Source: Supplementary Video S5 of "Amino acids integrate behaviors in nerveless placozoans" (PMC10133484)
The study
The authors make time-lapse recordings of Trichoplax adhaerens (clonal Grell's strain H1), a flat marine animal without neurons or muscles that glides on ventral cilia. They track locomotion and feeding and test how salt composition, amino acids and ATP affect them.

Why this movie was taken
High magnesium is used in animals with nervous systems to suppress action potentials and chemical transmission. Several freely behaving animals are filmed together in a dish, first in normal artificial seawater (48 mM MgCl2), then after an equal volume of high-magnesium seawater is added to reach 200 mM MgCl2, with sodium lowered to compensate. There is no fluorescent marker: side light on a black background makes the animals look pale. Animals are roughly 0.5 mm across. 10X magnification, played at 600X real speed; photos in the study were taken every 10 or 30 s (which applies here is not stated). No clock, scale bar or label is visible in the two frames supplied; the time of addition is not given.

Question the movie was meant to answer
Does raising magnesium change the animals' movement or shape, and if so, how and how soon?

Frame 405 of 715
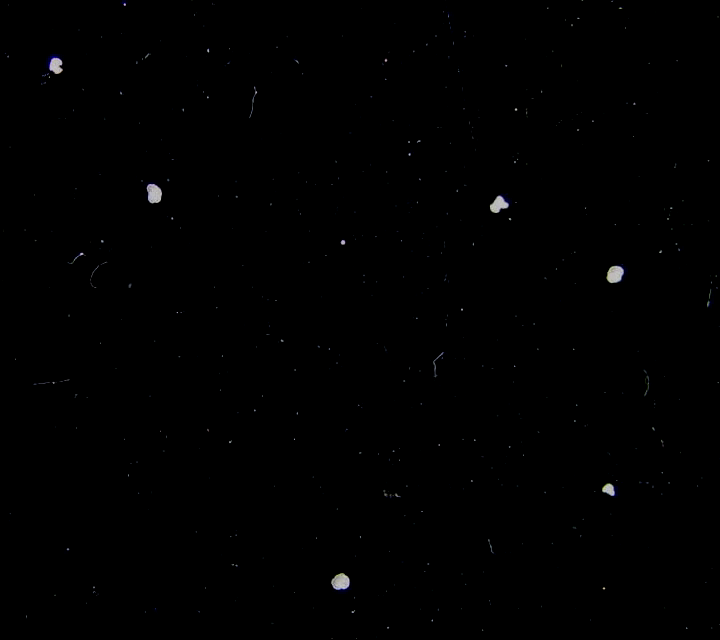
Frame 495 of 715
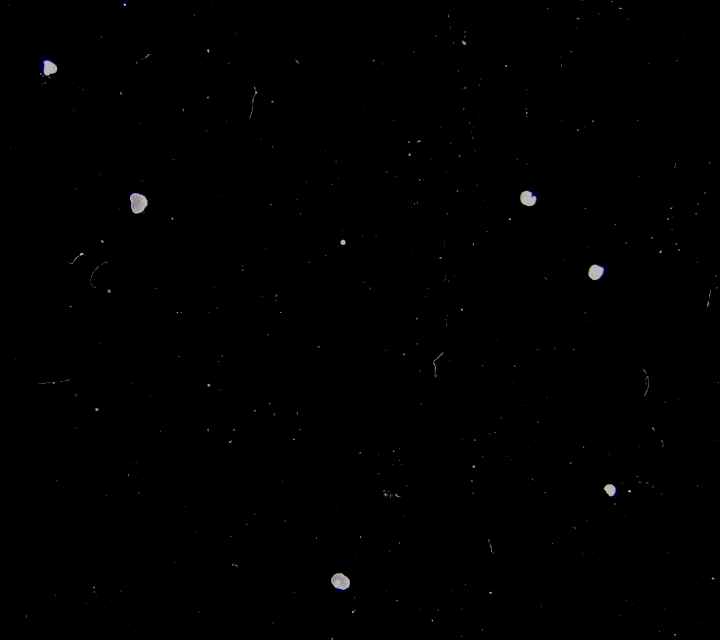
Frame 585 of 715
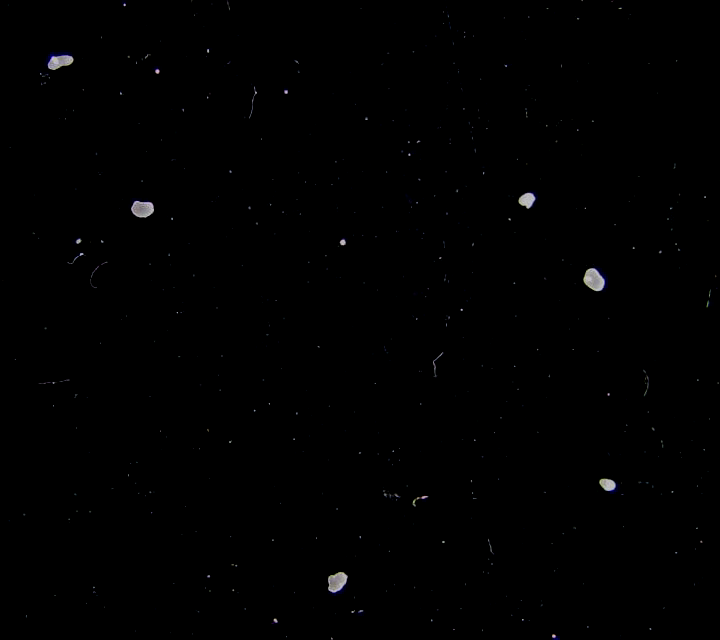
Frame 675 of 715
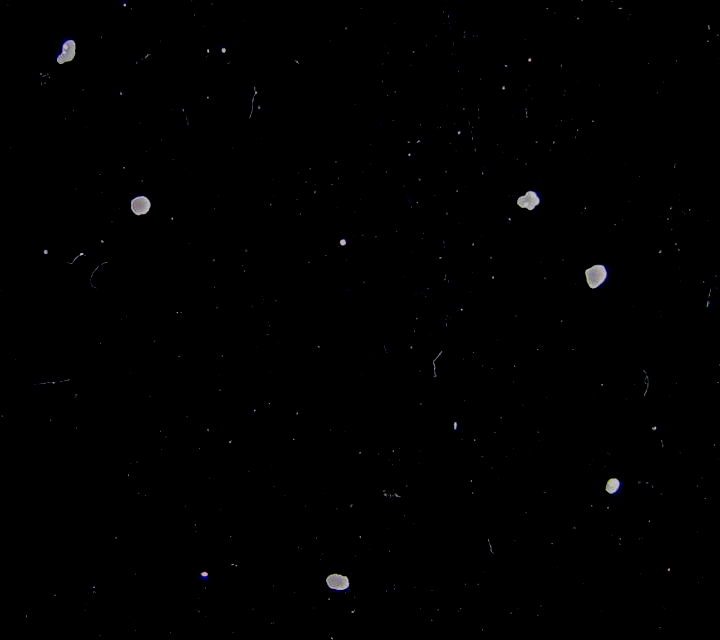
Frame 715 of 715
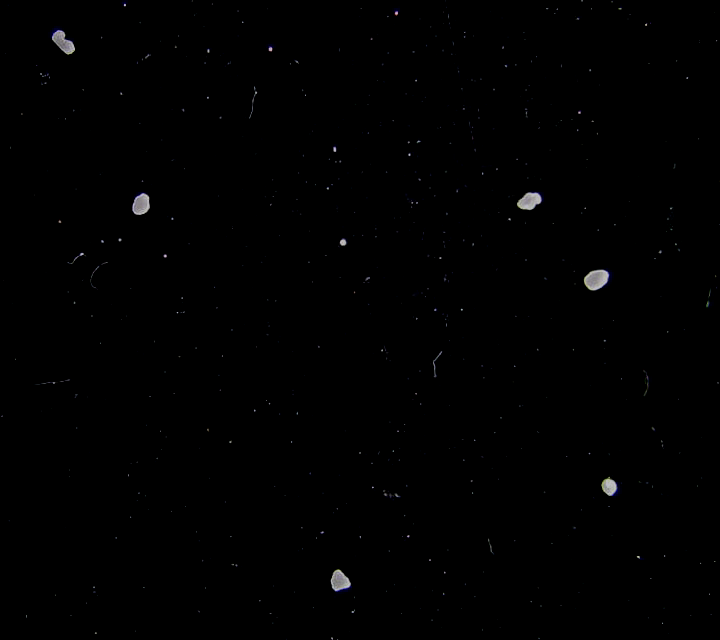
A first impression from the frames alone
Gliding is nearly lost while the plates keep reshaping. Seen: from about 495 each animal stays close to its spot, yet the right plate swings its long axis, the bottom plate goes from oval to blunt triangle, and the upper-left plate forms and bends a bar. Known: ventral cilia drive gliding, and contractile epithelia probably reshape the plate. Inference: the new seawater affects net ciliary thrust or traction much more lastingly than contractility. This is not general paralysis, and because the plates are spread again, reduced ciliated contact is a weak explanation. Cilia and mucus are not visible, so slowed beating, lost alignment, poor mucus traction and tighter adhesion all remain open.

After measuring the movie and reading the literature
High magnesium: animals wobble in place, already reported
About 20 minutes after magnesium is raised, five of six of these flat nerveless animals travel far less than before but keep rocking and changing outline in place, less than before, which the source paper largely states and plots.

Trichoplax glides on ventral cilia and changes outline as it goes. The first reader saw that, late in high magnesium, the animals stay put but keep reshaping, and inferred that ciliary thrust or traction suffers more than contractility.

What this movie cannot test comes first: cilia and mucus are not visible, and there is no sodium control, washout or second high-magnesium movie. Cause and mechanism are therefore inferred.

The stopping is real in five of six animals. Mean five-minute displacement after frame 495 is about a fifth of baseline (median ratio 0.21, p=0.03). The sixth, the right animal, was already parked in normal seawater and moved most early after the addition. The upper-left animal still drifts, with 5 of 19 late intervals at 8 px or more. The field shift at the splice does not explain the loss, and in another movie animals left 12 hours in the dish still travel.

Reshaping continues above noise but is not spared. With position and rotation removed, five-minute outline change falls in all six animals, to a median 0.68 of baseline, or 0.56-0.60 over five other segmentation settings. It falls less than travel, so the reader's contrast holds in weaker form. Brighter outlines could add to the drop.

What remains is mostly rocking. Successive steps become negatively correlated in five of six animals; the lower-right animal is the exception. Path falls by about a third, not significantly (p=0.06), and partly recovers. Body area is back in five of six by 606-715 while travel is not, so small contact is a poor account then, but four animals were still small in 495-605.

All four low-calcium animals stayed in place, two with clear reshaping and two with little. Glycine-treated animals keep travelling.

The source paper already reports this. After 20 minutes animals 'only rotate and wobble in one place', citing this video, and Figure 3 plots displacement collapsing with path preserved. It infers that cilia keep beating but lose coordination. Earlier work saw beating cilia and shape change without gliding in calcium-free seawater, with weaker attachment and little mucus. By that analogy I favour lost coordination or traction (about 65%) over slowed cilia with contractility spared (about 15%).

What is left as new is small: reshaping is reduced, and rocking makes path length weak evidence that ciliary beating is unchanged. The finding is right in outline, overstated for the right animal and for spared contractility, and already in print.

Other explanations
(1) Slowed or arrested cilia with contractility spared (nearest to the reader), about 15%. For: travel falls more than reshaping. Against: reshaping falls in 6 of 6; peptide-induced ciliary arrest leaves animals almost motionless at their edges (PMC5612019). Cilia unseen, so not excluded.
(2) General slowing of cilia and contraction together, about 10%. For: travel, reshaping and (in 5 of 6) path all fall. Against: path recovers by 606-715 to 59-127% of baseline while travel does not.
(3) Tighter adhesion, about 5%: not measurable; the calcium-free state has weaker adhesion.
(4) Smaller ciliated contact, about 3% as a full account: by 606-715 area is 90-132% of baseline in 5 of 6 while travel stays low. It may matter in lower-right, and in four animals during 495-605.
(5) Chance pauses or time in the dish, about 2%. For: the right animal was parked like this in normal seawater. Against: 5 animals that travelled at baseline are low together; other animals still travel after 12 h and Fig. 2E shows acceleration.
(6) Lighting or splice artefact: rejected for travel; the reshaping drop survives five segmentation settings, though brighter, smoother edges could add to it.
SEPARATE, about cause not mechanism: lower sodium or solution exchange rather than magnesium is open. Glycine addition did not stop animals, but that is not an equal-volume exchange control.

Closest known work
Nearest: PMC10133484 (source, opened): same movie, same finding, same 20-min onset. Left as new: only numbers (reshaping down to about 0.6-0.7; residual steps anti-correlated in 5 of 6).
PMC5612019 (opened): calcium-free seawater, cilia beat and shape changes similar to normal, but no gliding or rotation and weaker attachment. Same dissociation, different ion; there shape change was called similar to normal, here it is reduced.
PMC6737977 (opened): calcium-free animals migrate much shorter distances with little mucus; a traction mechanism, not tested with magnesium.
PMC10089153 (opened, passages): normal animals shift between polarized, rotating and disordered movement; no magnesium passage returned.
PMC4558020 (abstract only): gliding stops during feeding because cilia stop beating.

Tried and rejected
Steady in-place rotation: long-axis turns are small against step noise in near-round plates, so rotation, which the paper reports, is neither shown nor excluded. Splice shift as the cause of lost travel: rejected. Segmentation settings as the cause of the reshaping drop: rejected over five settings. Position noise as the residual path: rejected (0.03-0.04 px simulated against 0.8-2.2 px steps; a nearly still Video 6 animal gives 1.7 px per 15 steps against 12-33 px). Time in the dish: not supported. Three more searches gave no other high-magnesium placozoan study among the hits. Corrected from my first draft: 'all six low together' (upper-left is not), and late path recovery of 54-127% (it is 59-127%).

